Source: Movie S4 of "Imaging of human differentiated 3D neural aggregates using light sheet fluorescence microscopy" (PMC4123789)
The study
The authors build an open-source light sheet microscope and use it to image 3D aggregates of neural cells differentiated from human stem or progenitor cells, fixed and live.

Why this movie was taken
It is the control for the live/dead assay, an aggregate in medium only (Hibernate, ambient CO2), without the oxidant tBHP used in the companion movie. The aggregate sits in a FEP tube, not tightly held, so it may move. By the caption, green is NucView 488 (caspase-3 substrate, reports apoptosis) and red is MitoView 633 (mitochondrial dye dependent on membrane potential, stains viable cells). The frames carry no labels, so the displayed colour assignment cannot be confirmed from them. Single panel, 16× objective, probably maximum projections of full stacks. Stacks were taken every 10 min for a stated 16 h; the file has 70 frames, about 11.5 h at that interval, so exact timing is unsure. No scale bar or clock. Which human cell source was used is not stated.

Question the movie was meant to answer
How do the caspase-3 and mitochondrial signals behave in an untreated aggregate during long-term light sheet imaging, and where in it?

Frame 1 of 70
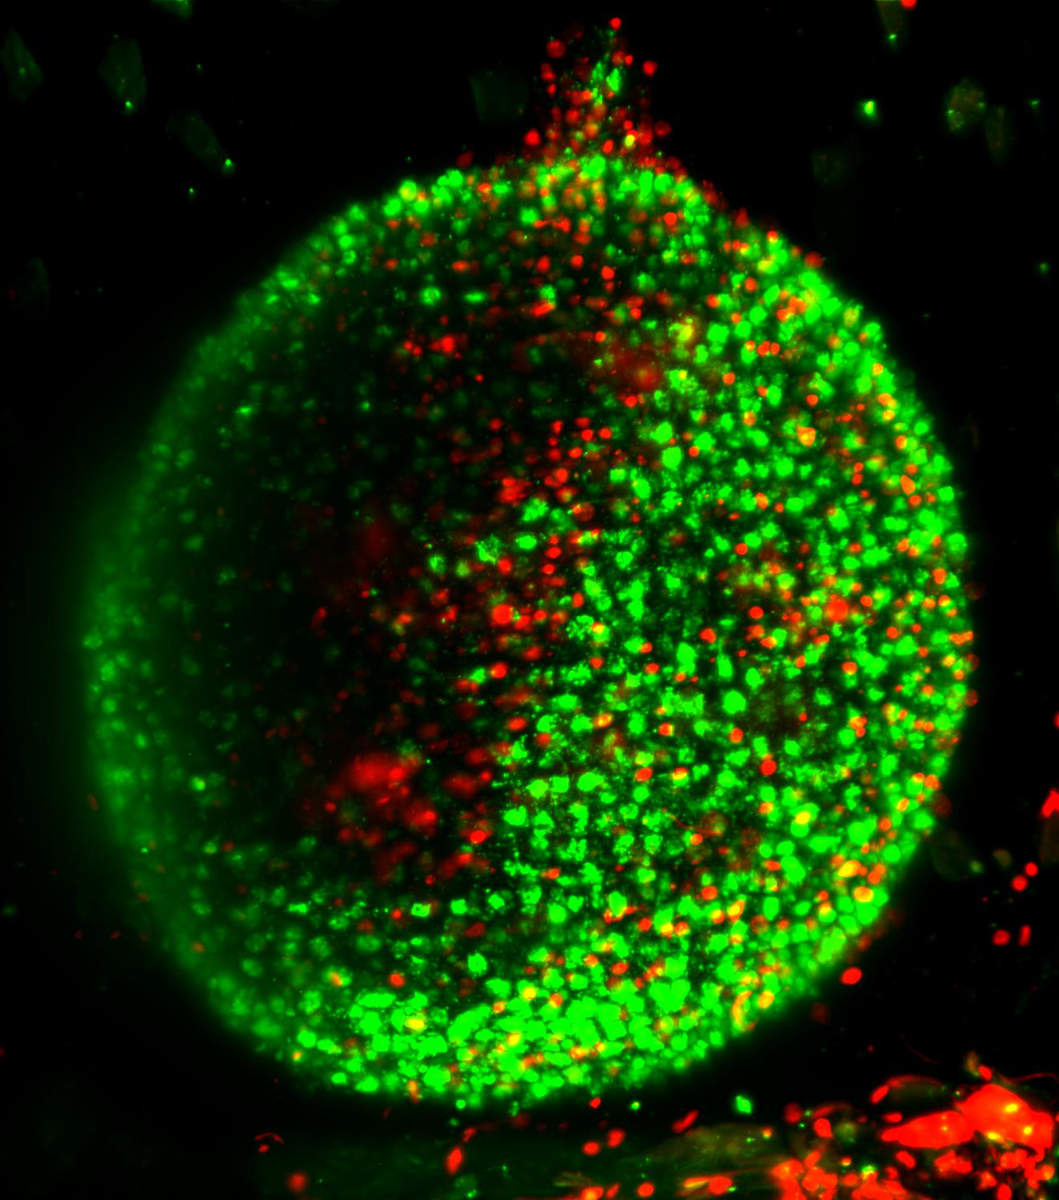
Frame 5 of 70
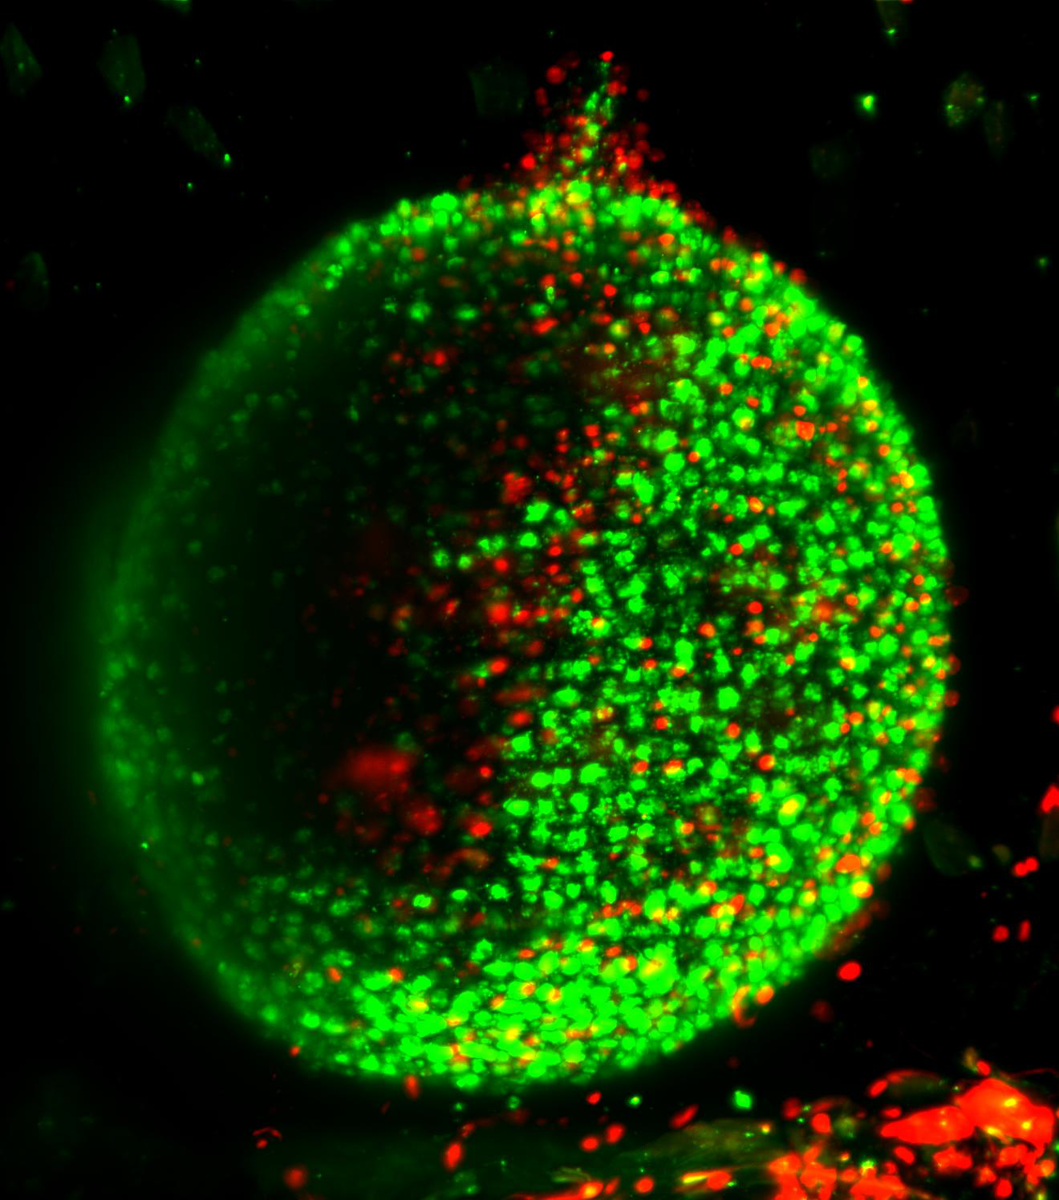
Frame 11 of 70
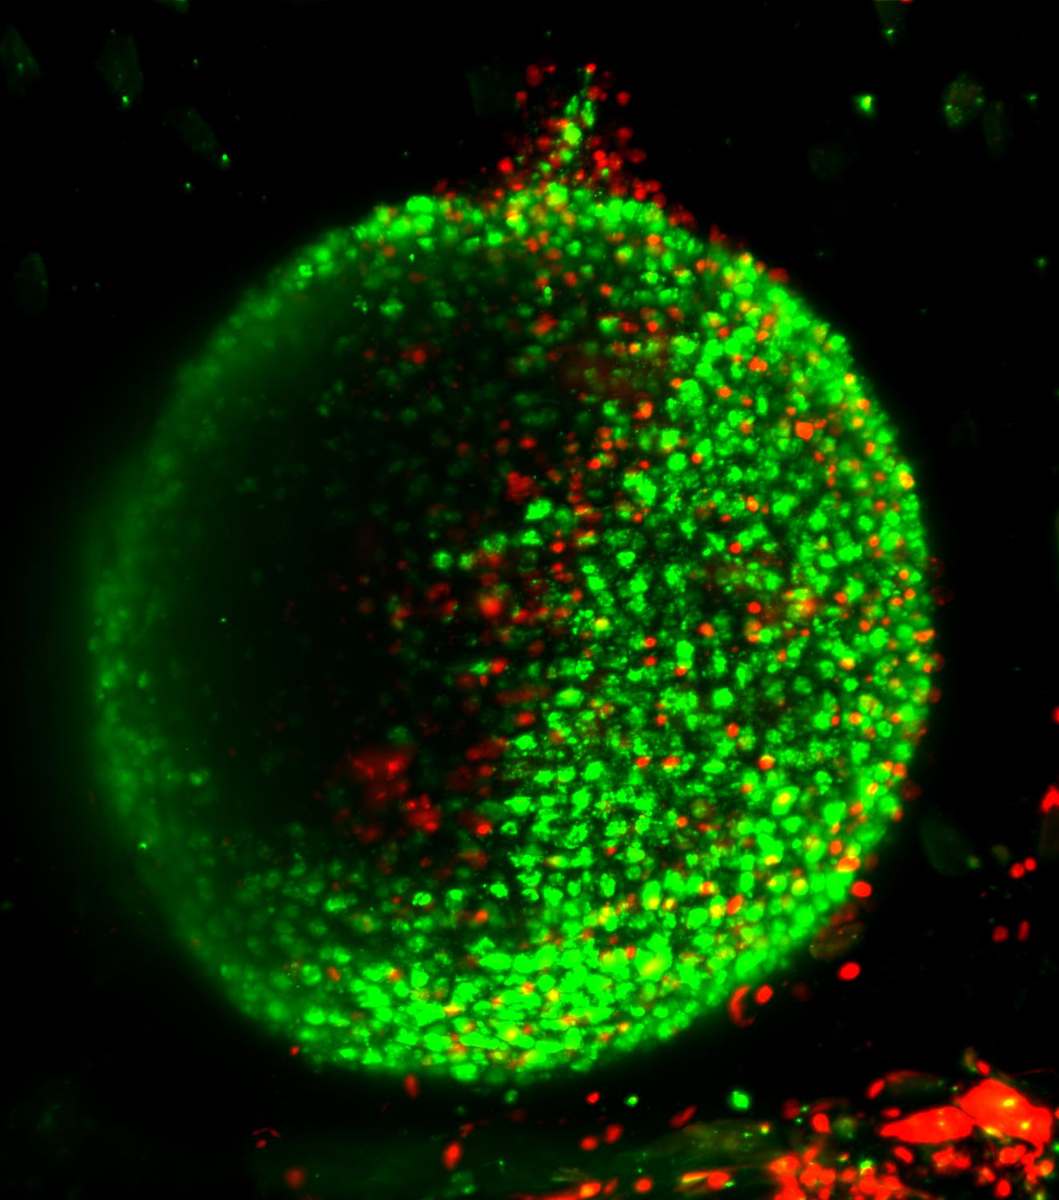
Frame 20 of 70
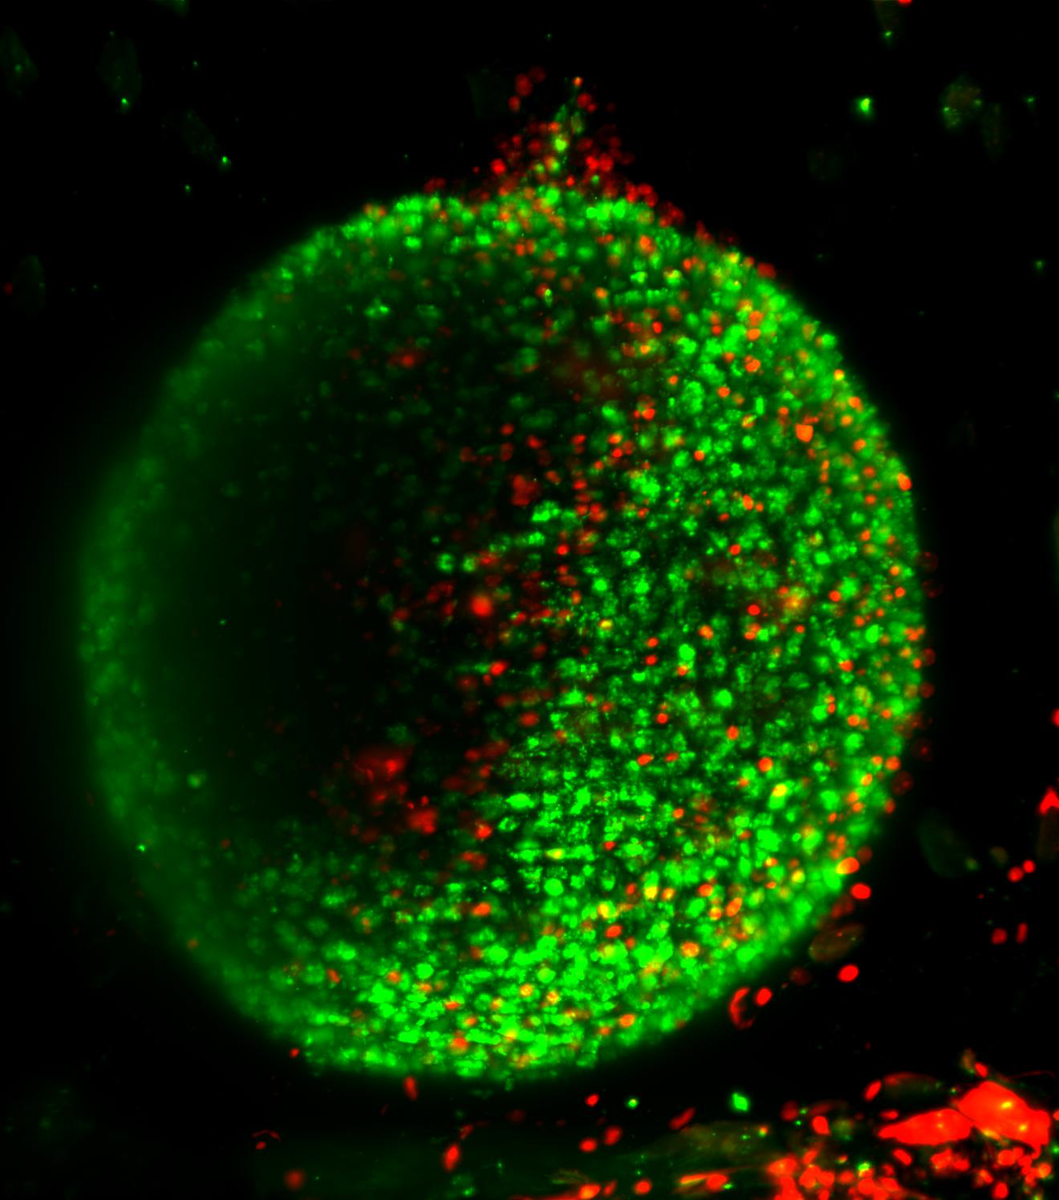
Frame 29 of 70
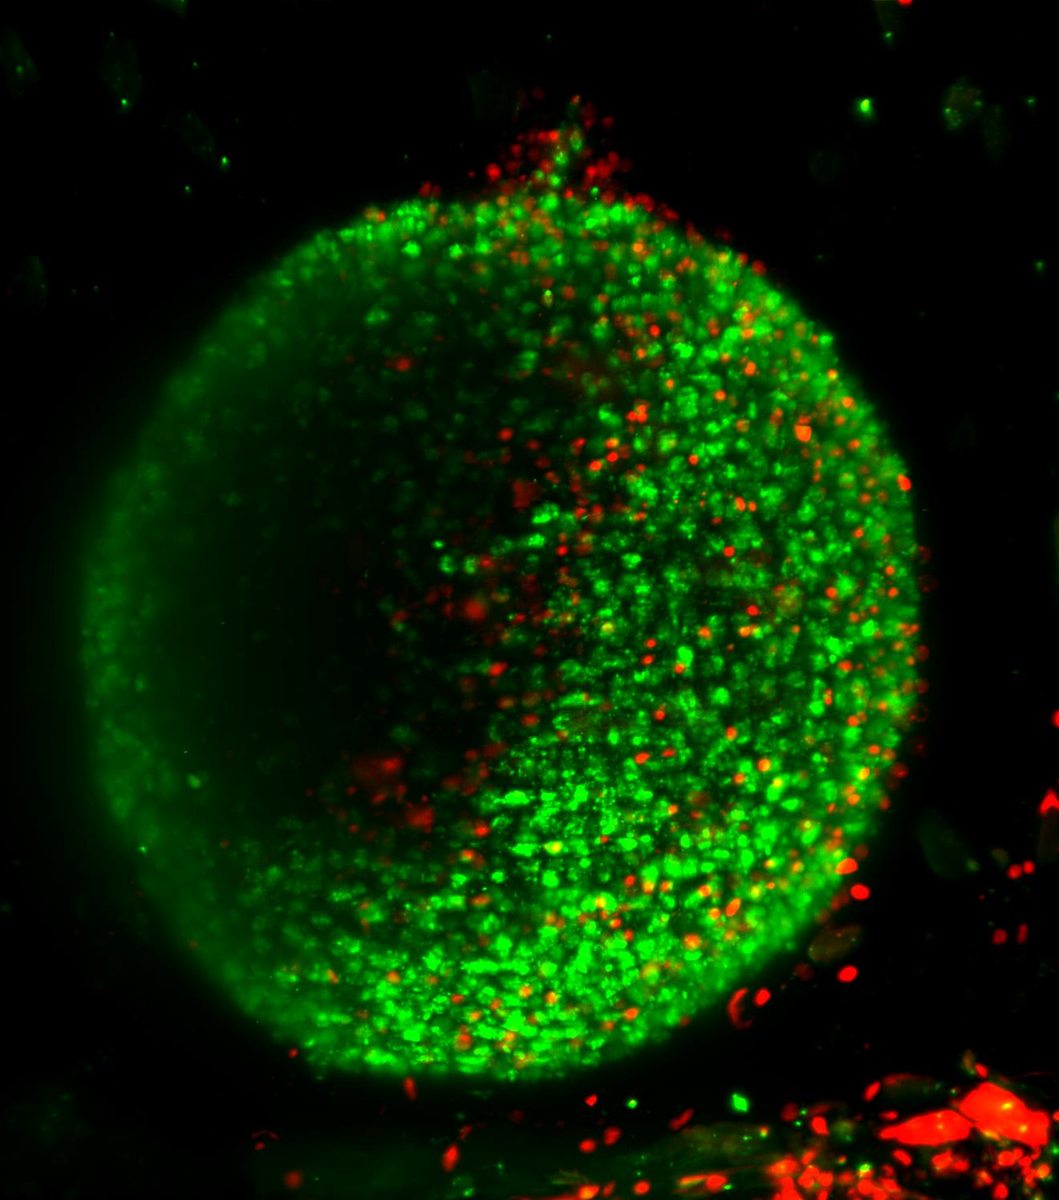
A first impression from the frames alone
Internal zone where compact signal outlasts granular signal. Frames: along the border with the dim half, compact bodies and a hazy cluster are visible where granular signal is weak or absent, and they persist in place while dimming. Knowledge: far-red light normally survives scattering better than green, so if compact bodies are NucView 488 and granular ones MitoView 633, depth loss alone should favour the granular signal. Inference: this could be a real inner zone of dying, poorly polarised cells (diffusion-limited, or a cavity collecting dead cells), poor MitoView penetration, or evidence that the compact channel is the far-red one after all.

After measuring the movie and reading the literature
Dead-cell band beside dim half stays unexplained
In one untreated ball of human neural cells, a strip of compact spots and hazy clumps stands out where the other dye is weak, but it covers at most about a tenth of the inner area measured, is not seen in the companion movie at its start, and cannot be told apart from uneven lighting and flattening of the 3D stack without depth data.

What could decide this finding, depth, an opposite view and raw channels, is not available. It rests on one aggregate in one projection. 

The band is there. Compact bodies and a hazy cluster stand out beside the dim half where the granular signal is weak. As an area where only the compact signal is present, it covers about a tenth of the measured core at frame 1 and about 5% at frame 70. The cluster barely moves, but only 22 of 59 band bodies and 6 of 20 cluster bodies could be linked to the end, against 28 of 69 in the lit half. The band core and cluster dim more than the lit half. So the compact signal does not outlast in time. 

In space the answer is mixed. Just past the border green falls threefold and red does not, yet bodies are no denser there, and further left green remains while red is gone. Measured from the lit edge, red reaches deeper in 13 to 17 of 30 comparisons depending on the measure. At frame 1 the clipping-robust measures put red 44 to 64 px deeper; later frames mostly put green deeper or equal. 

The oxidant movie points to reversed colours in the legend: displayed-red bodies rise from 157 to 334 and displayed-green spots fall from 462 to 110. The statement that most control cells are viable also clashes with the legend of Figure 6. If so, the compact bodies are the caspase reporter, as the first reader assumed. In that movie green goes deeper in 14 to 19 of 20 comparisons, and a red-only zone is nearly absent at frame 1, appearing only later. The zone therefore fails to repeat in 0 of 1 companion, though that movie is treated and not matched. 

The best guess, about even odds, is ordinary: scattered apoptotic bodies, light from one side, and a flattened stack. Other aggregates in Figure 2 show the same bright and dim halves. Against it, shorter-wavelength red should have faded first in this movie too, and did not. A real depolarised patch, poor dye entry, or a surface seam of dead cells all remain open. 

The paper shows the band in Figure 6A without comment. Apoptotic spheroid cores and necrotic neurosphere cores are known, so either reading would be ordinary. The useful by-product is the probable colour reversal.

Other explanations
1) Real inner zone of dying, poorly polarised cells or a dead-cell cavity, about 0.2. FOR: specific green loss, S4/S5 difference, hazy clumps. AGAINST: no pile-up in density, falling red over time, no z data.
2) Poor MitoView entry or retention inside, about 0.15. FOR: same green loss; the paper reports antibody exhaustion in outer layers, though an antibody is not a small dye. AGAINST: S5 green extends past red at frame 1.
3) Surface seam or patch of dead cells continuing from the top tuft, about 0.1. FOR: continuity in red; median body width 10 px in band and lit half alike. AGAINST: haze of the cluster.
4) Legend colours correct (compact channel is far-red MitoView), about 0.1. FOR: legend; red not lost first in S4. AGAINST: S5 response and S5 depth order. This likelihood concerns colour identity and is separate from 1-3.
5) Bleed-through or noise: about 0.05; distinct patterns, tracked structures.

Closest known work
Nearest opened: PMC11637012 (passages): tumour spheroids with high cleaved caspase-3 and HIF at the necrotic core. Same: inner death zone in spheroids up to 400 um. Differs: immunostained tumour cell/macrophage spheroids, radial profiles. Left as new: only an unexplained band in one neural aggregate; no new principle.
PMC10488062 (passages): describes necrotic cores scaling with neurosphere size. Differs: background statement, rat neurons.
PMC4394481 (passages): caspase-3 FRET in HeLa spheroids by light sheet; no such band in the passages read.
PMC10093082 (passages): TMRM in neural spheroids; no depth zone in the passages read.
PMC5938225 (search abstract only): scattering and absorption limit light-sheet depth.
PMC4123789 (source, opened): same image, zone not discussed.

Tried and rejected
Binning from a green border (selection bias; reversed by a red border). Red pile-up in the band (density flat). Greater blur of band bodies (median width equal). Red bodies excluding green: 71% of 55 band bodies vs 62% of 65 lit bodies sit on lower green at frame 1, not decisive. My first claim of equal channel loss at frame 1 was weakened: clipping-robust measures put red deeper. Repeated frames: no identical neighbours. One analysis returned nothing and was rerun. Group follow-up searches found nothing closer.

